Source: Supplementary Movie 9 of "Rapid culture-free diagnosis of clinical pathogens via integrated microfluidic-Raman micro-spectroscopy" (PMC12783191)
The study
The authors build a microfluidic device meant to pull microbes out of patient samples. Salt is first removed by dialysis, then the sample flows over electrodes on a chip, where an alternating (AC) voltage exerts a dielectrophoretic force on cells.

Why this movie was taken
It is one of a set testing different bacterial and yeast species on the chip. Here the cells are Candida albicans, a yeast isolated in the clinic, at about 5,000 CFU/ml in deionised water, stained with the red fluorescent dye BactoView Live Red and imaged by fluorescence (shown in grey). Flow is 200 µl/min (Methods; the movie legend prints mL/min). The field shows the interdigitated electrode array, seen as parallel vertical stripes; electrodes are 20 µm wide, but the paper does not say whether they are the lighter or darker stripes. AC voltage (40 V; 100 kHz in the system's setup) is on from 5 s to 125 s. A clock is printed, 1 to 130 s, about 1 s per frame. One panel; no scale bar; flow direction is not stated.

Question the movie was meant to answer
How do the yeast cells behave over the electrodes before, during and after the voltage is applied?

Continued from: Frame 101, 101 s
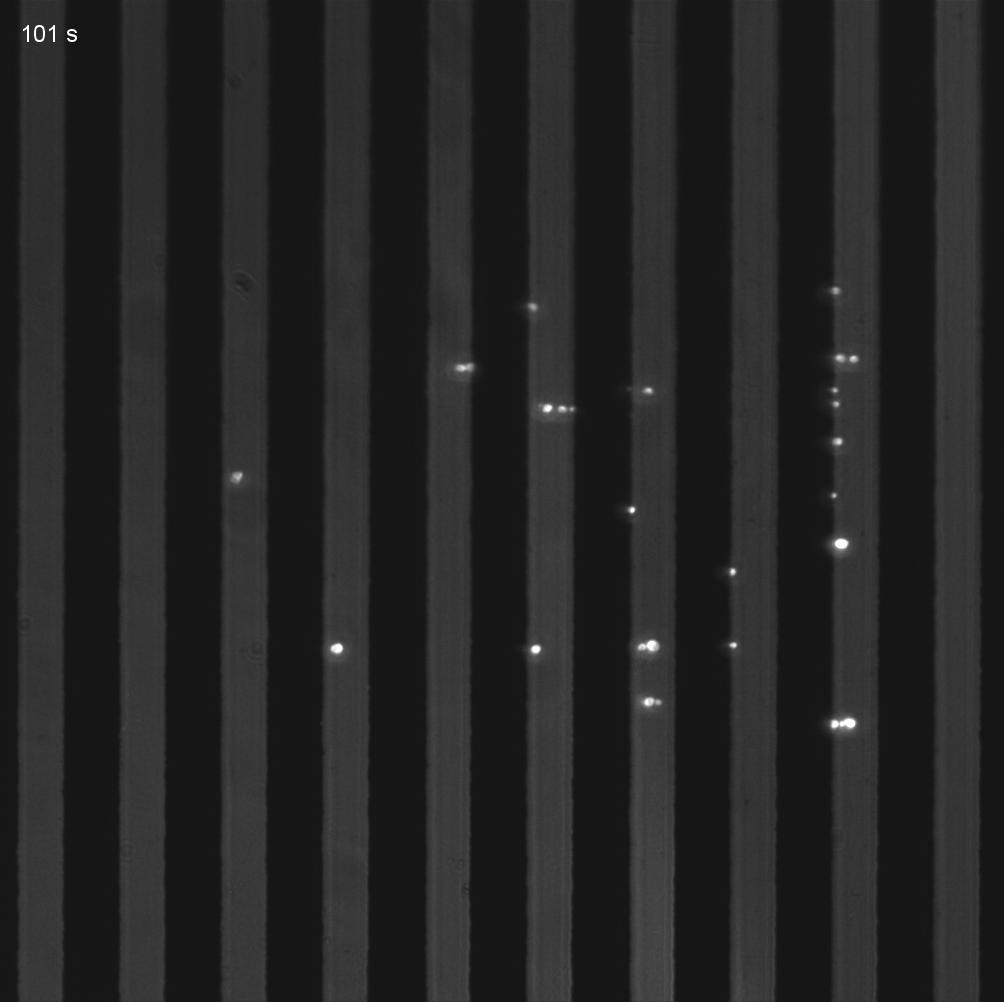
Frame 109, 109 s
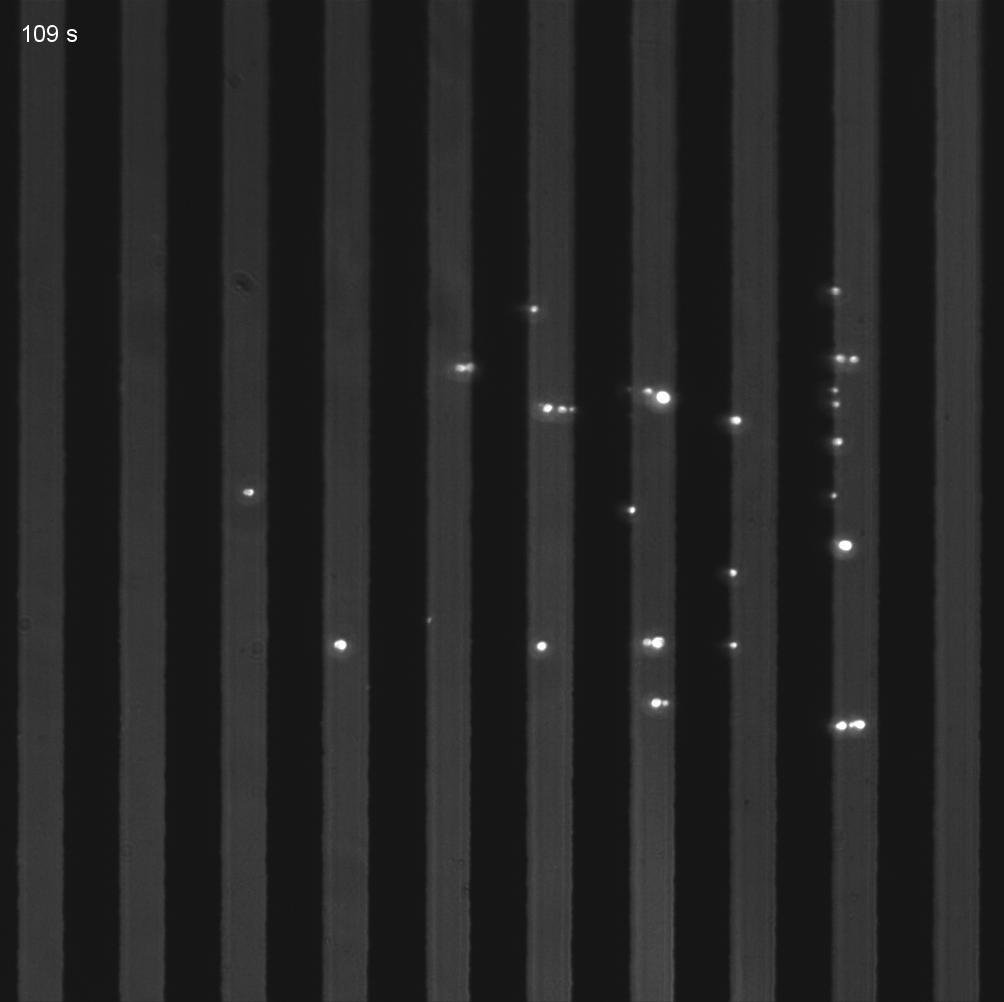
The sudden rearrangement gives way to renewed capture and smaller shifts. No held yeast is lost, and three bodies join: a large, bright one at 104 s, a single cell at 107 s and a very dim speck at 108 s, perhaps a tiny or poorly stained cell. The large body, perhaps a clump, stops beside a held yeast, slightly out of line with it, so local crowding or flow may compete with dipole alignment. The single yeast that crossed its stripe at 101 s moves about 7 µm more by 102 s and then rests near the middle.

The two-lobed body that left its edge keeps working inward in small steps. Then, between 107 and 108 s, four other bodies jump 1-2 µm within a second, all toward the same side of their stripes, and a small, dim one follows at 109 s. Most of the rest, bright and dim alike, stay still, so size alone does not decide which cells move. All the held cells look about a sixth brighter by 109 s, while the stripes do not, so something common to the whole field changed; a change in voltage, flow or the excitation light could contribute. The jumps run opposite to the hops at 80 and 83 s, so steady drag in one direction does not explain both.

In the lowest row on the crowded stripe, the two bright bodies have parted by about 2 µm around the small, dim one, which suggests a row of neighbouring cells rather than a rigid mother and bud.

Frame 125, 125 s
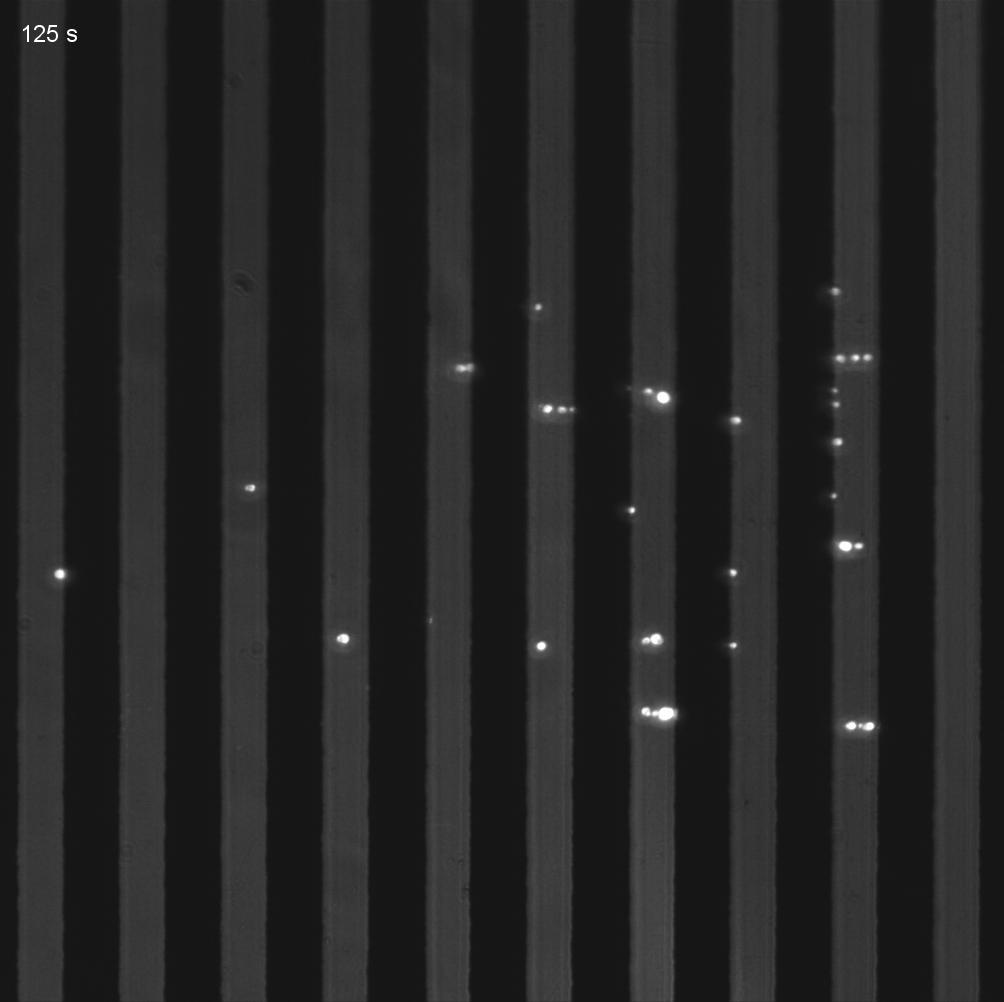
Dipole attraction between cells now shapes capture: of four arrivals, three join yeasts already held. A small cell attaches to a large body at 112 s, another extends a pair into an evenly spaced row of three at 117 s, and a large, bright body docks on a two-lobed one at 122 s. Each adds to the end of a row lying across the stripe, as pearl-chaining predicts, since a held cell concentrates the field at its poles. Chains reaching inward, with no yeast ever resting inside a darker stripe, hint that the lighter stripes are the gaps, where the field runs from electrode to electrode.

The last docking moves the two-lobed body about a cell width with its lobes still together, and at 110 s the lowest row on the crowded stripe shifts about 4 µm inward with its spacing kept, so these cells are coupled yet not glued down. Another bright yeast keeps changing place by a few micrometres without escaping, so the trap confines it loosely.

The fourth arrival, seen once, sits on a previously empty stripe. No yeast is lost by 125 s, so release is not yet visible.

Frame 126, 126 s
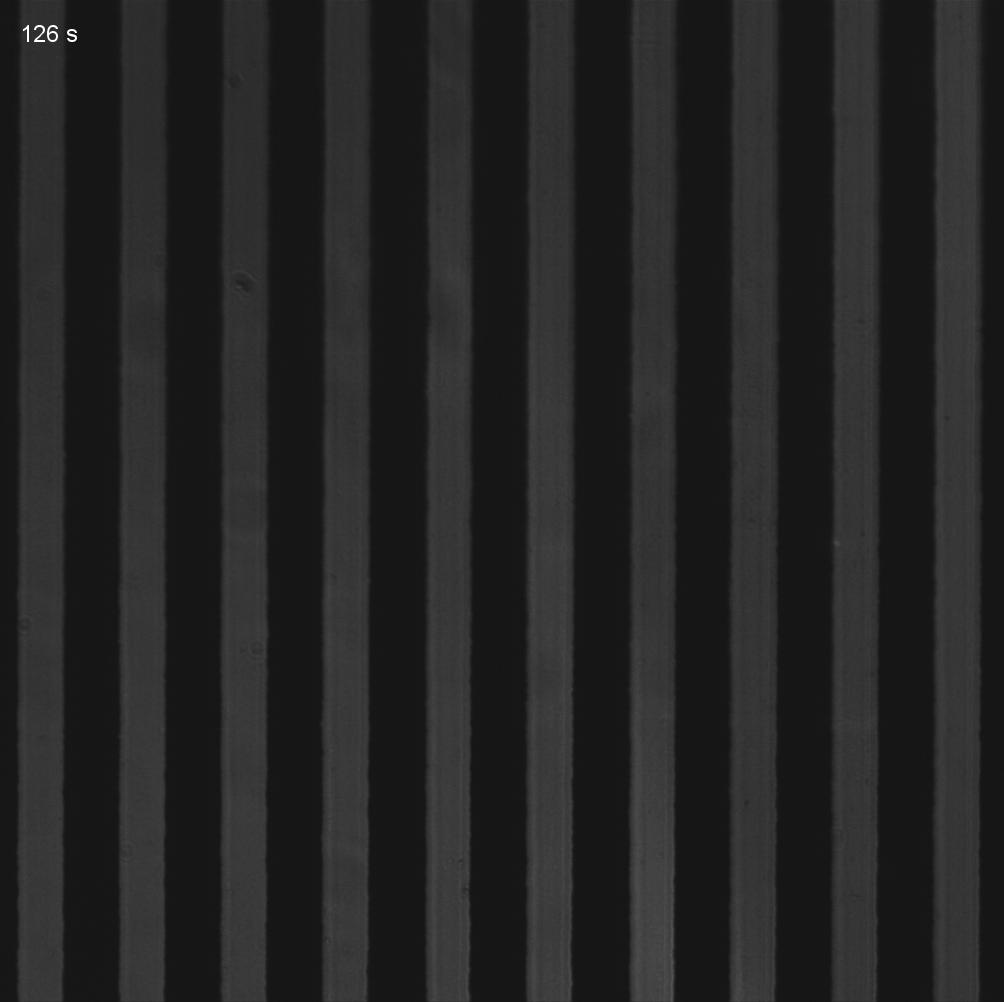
The yeasts are released all at once: with the voltage due to end at 125 s, every held cell, pair and chain has left the edges by 126 s. Without the field, induced dipoles should vanish in far less than a millisecond, taking both the pull to the edge and the attraction between cells with them, so drag alone then acts. The stripes remain sharp and equally bright, so lost focus or lighting does not explain the disappearance.

Even the first cell, held for well over 110 s, goes, as do the small, dim ones. This rules out the lasting adhesion I left open at 52 s: the field, not the surface, was holding them. One faint mark remains on the crowded edge, too dim to call a stained yeast.

The cells left between frames, so their direction, and whether chains broke up or travelled intact, cannot be seen. Such clean release would let captured yeasts be collected downstream, but does not show that they are alive.

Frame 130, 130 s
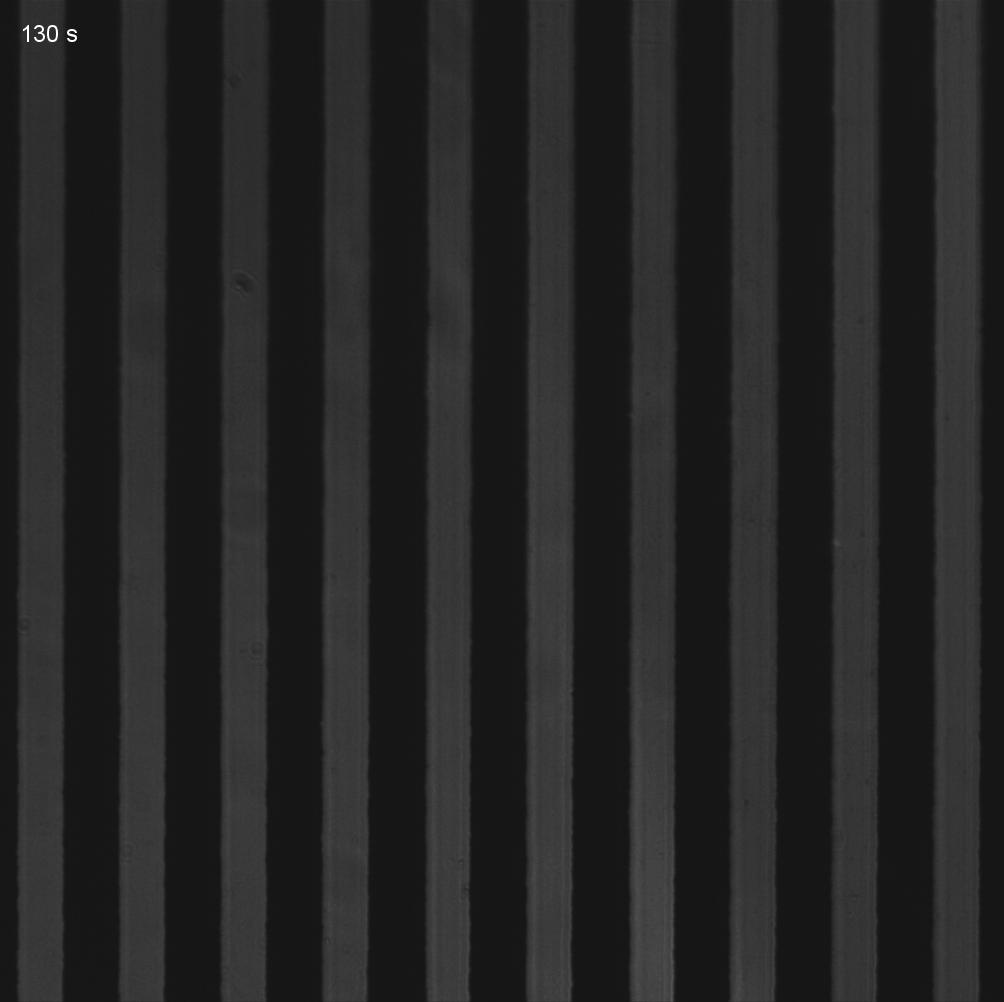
With the field off, the array stays empty: no yeast returns to an edge or settles on a stripe between 126 and 130 s, so the release was complete and lasting. Nor do released cells catch again on the stripes in view, as expected if capture needs live dipoles rather than a sticky surface. The field is probably 350-450 µm across, so flow probably carried many cells hundreds of micrometres within about a second, though some might have lifted out of focus.

The lack of new cells is weaker evidence. About thirty yeasts were caught in 120 s, or one every 4 s, so a 4 s gap could occur by chance. Others may pass too fast or too high to be seen.

The faint mark on the formerly crowded edge has not moved, so it is probably a surface flaw or stuck debris. Overall, the yeasts were held reversibly by the field, but these frames do not measure what fraction was caught or whether the cells survived.

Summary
Candida albicans* yeasts have a conductive cytoplasm inside an insulating membrane. In low-salt water, an AC field of this frequency should polarise them more than the water and pull them toward strong field (positive dielectrophoresis, reported for this species at 10-500 kHz, PMC7143313), against drag. At 1 s, before the voltage, no stained yeast was held. The first settled at 10 s. Twelve bodies were held by 52 s and twenty-one by 100 s, most of them at or a few micrometres inside stripe edges. Sparse, irregular arrival probably set the pace, since cell division is too slow.

Cells stayed mobile: two hopped between edges (80 and 83 s), about a third shifted abruptly at 101 s, and several stepped 1-2 µm together at 108-109 s, without clear loss. From 66 s, and more often after 100 s, newcomers joined held cells in rows across the stripes, as attraction between induced dipoles predicts. Long-held cells faded, probably by bleaching. By 126 s, just after switch-off, every yeast had gone, and none was held at 130 s. The faint mark on the formerly crowded edge was already there at 1 s, so it is not a yeast.

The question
Before the voltage, no yeasts were held (1 s). During it, they accumulated at or near stripe edges, stayed for up to about 115 s, sometimes changed position, and increasingly joined one another (18-125 s). Afterwards they all left within about a second (125-126 s) and none was recaptured in view (130 s). The movie therefore clearly shows field-dependent, reversible holding. It answers the fuller question partly: free-flowing cells were not resolved before, during or after the voltage, so it cannot give capture efficiency, flow direction or the manner of release. The pre-voltage view is brief, and viability was not tested.

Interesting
First, rows of cells across the stripes grew by end-to-end joining. Dipole chaining is likely (fairly sure), but some doubles may be mothers with buds; moving together does not settle it, since a pair seen to form also moved as a unit. A chitin stain marking bud necks, with fast imaging at switch-off, would separate them: chains should fall apart, while buds stay attached.

Second, held yeasts occupied only a middle band along the stripes, most densely near one end of the array. In companion recordings of *C. glabrata* and *C. parapsilosis*, held bodies also lie mostly in a middle band, so chance is unlikely. Cells may arrive in a narrow stream across the stripes and be depleted as they go (moderately sure of the band, unsure of the cause). Tracer beads, with the field off and on, would show the stream.

Third, some yeasts moved abruptly at 101 s and again at 108 s, while neighbours, bright and dim alike, stayed still, and all held cells looked about a sixth brighter just after the second shift. The *C. glabrata* recording shows a similar sudden rearrangement near 100 s. A flow or voltage disturbance acting on loosely held cells is possible (unsure). Recording voltage, flow and excitation light alongside the movie, with brightfield sizing of the cells, would test this.

